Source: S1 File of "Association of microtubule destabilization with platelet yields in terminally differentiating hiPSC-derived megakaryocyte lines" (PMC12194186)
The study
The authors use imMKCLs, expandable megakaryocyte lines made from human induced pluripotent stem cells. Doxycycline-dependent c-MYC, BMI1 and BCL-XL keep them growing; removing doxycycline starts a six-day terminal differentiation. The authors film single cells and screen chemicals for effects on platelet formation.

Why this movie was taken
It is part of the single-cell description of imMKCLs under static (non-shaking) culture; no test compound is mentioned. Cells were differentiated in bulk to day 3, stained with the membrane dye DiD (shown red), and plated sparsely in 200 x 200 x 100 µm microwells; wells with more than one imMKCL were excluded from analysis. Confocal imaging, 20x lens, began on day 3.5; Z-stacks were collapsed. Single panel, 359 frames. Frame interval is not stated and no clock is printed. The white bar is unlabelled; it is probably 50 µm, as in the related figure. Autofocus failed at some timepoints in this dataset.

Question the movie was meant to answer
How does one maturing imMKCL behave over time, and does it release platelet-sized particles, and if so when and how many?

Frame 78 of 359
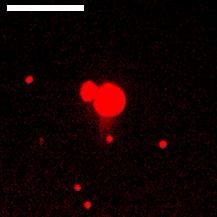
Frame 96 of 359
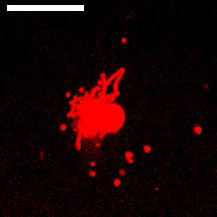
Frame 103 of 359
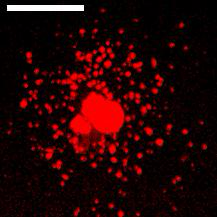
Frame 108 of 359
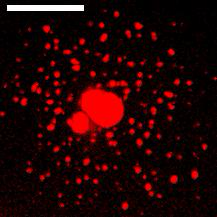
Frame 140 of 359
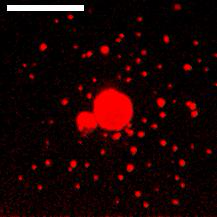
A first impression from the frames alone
After rounding, the cell releases about 150-200 platelet-sized particles in one polarised burst without shaking, and the body survives. Seen: after tens of frames of irregular shape the main body becomes smooth and round (72-82). One flank then ruffles (93) and bears branched and looped shafts (96), and by 103 these are replaced by a cloud of particles. The opposite flank stays smooth and the body remains intact. The active step takes about 12 of 359 frames. Established: shear and turbulence usually promote release, and proplatelets extend by microtubule sliding. Inference: the compact round phase may be a preparatory state, and release is a threshold-like event confined to one flank rather than steady shedding. Rupture-type or apoptotic fragmentation of the processes could look the same.

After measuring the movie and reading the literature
Platelet-forming cell sheds particles in one burst
A platelet-forming cell in unshaken medium sprouts threads from one side and sheds over a hundred platelet-sized particles within minutes, as its authors already report, while the idea that rounding up prepares the burst rests on this one cell and was not confirmed in 24 others.

Megakaryocytes make platelets by drawing their cytoplasm into threads that break up. The claim was that this cell rounds up, then bursts from one side, without shaking, and survives.

What cannot be settled comes first. No movie carries a tubulin, caspase or membrane-integrity marker, so cause and viability are untested. One-sided origin can be seen in only one cell.

The burst is real. In this cell a lobe bulges at frames 91-92, ruffles at 93, bears branched and looped shafts at 94-96 and shatters at 97-98. Particles go from 22 at frame 96 to 146 at 100 and 170 at 105; settings shift the last figure between 111 and 204. At an inferred 4 minutes per frame, most release takes about 16 minutes. The authors already report it: the caption calls it burst-like, and Figure 1B shows this cell at frames 1, 85, 96, 100 and 221. In the second movie, 29 of 161 objects rise abruptly, 24 after filtering.

Rounding as preparation is seen once. The cell quietens before the burst, shape change falling from about 0.26 to 0.145. In the second movie, none of 24 bursting objects quietens as much, and only 10 fall at all. This test has teeth: the main movie blurred and shrunk fivefold still shows the drop, 0.208 to 0.133. But most objects there were already still. Of the eight that were moving, seven quietened weakly, against 53% of control windows. That is a hint chosen afterwards. My earlier argument from elongation failed its positive control and is withdrawn.

Proplatelet formation is the best reading because shafts come before particles, and the body later makes shafts again. Rupture, apoptosis or a second overlapping cell remain possible. Published necroptotic megakaryocytes swelled without visible platelet release, though slow imaging could have missed it.

Afterwards the body is wider, 424 to about 590 µm2, until it contracts from frame 181 with new shafts and a second particle rise. In the second movie 11 of 24 bodies widen by more than 10%, against 12% of control windows, but touching particles could inflate this and 13 do not widen so. A second rise occurs in 4 of 24, and the whole sequence in 1 of 24, in a well with two bodies. Two bouts from one cell is therefore one example, not a rule.

The burst is thus the source paper's own result; what remains is a question about the body afterwards. Unsaturated imaging of lone cells with a dye-exclusion marker would answer it.

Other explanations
1. Lytic rupture or necroptosis, ~0.1. For: sudden; body wider and dimmer for ~70 frames; 11 of 24 S2 bodies also wider. Against: shafts first; later contraction and new shafts. PMC7843594 saw swelling but no platelet release in necroptosis, with the caveat that release could be too fast for its 10-min frames.
2. Apoptotic fragmentation, ~0.1. For: BCL-XL is withdrawn; the companion becomes mottled. Against: branched looped shafts, no general blebbing. Untested.
3. A second, hidden cell bursts, ~0.15 (overlaps the others). For: lobed body, 13 µm companion, three lobes at 92, collapsed Z. Against: at 72-90 only one round body plus companion. It would change which cell acted, and the strongest S2 object (54) also holds two bodies.
4. Artefact, <0.02. Rise spans several frames, survives 12 settings, and matches Fig 1B panels of the same cell.
5. Rounding is incidental quiescence, or the main cell's release from its motile companion, ~0.8. See the 0 of 24 result; limits: small 4x bodies, unknown S2 frame interval, low baseline motion in most.

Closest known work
Nearest: PMC12194186 (source, opened). Same cell, same burst, named as burst-like. Left over: the quiet phase, one-sided origin and post-burst body changes, each at high resolution in 1 cell.
PMC7708911 (opened, passages): review; rupture under IL-1alpha releases many platelets at once, turbulence promotes imMKCL release. Differs: rupture in vivo. The primary 2015 paper was not found by search and not opened.
PMC7843594 (opened, passages): live necroptotic and apoptotic megakaryocytes; swelling, no platelet release seen.
PMC13601833 (opened, passages): imMKCL time-lapse in static culture, ~20% with extensions untreated; no single-cell burst kinetics in passages read.
PMC4397066 (opened, passages): apoptosis-dependent proplatelet increase after actin inhibition; population data.
PMC11186502 (opened, passages): centrosome clustering precedes proplatelets, another preparatory state.
PMC3720647, PMC3445798, PMC10572188 (opened; no matching burst result in the passages). PMC6211653, PMC5481742, PMC4761988: abstracts only.

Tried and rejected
My first draft said rounding was contradicted because S2 bodies were more elongated before bursts (18 of 24). Withdrawn: the same aspect measure also rises in the main cell (1.24 to 1.49 at 5x downscale), because the companion is included, so it is no test of rounding. My first draft also listed 4 of 12 second rises including object 92; across all 24, with a stricter definition of the first peak, it is 4 of 24 and 92 drops out. 'Quieting does not repeat' was narrowed after 7 of 8 mobile objects fell weakly. First S2 script returned nothing and was rerun. Mean particle direction for polarity: too noisy. Summed brightness as membrane mass: rejected for saturation. Against the widening: 13 of 24 S2 objects do not widen by >10%, and 2 narrow by more than 10% or nearly so (44 stays flat; 33 and 126 shrink). Noisy debris wells 4, 13, 2 dropped.

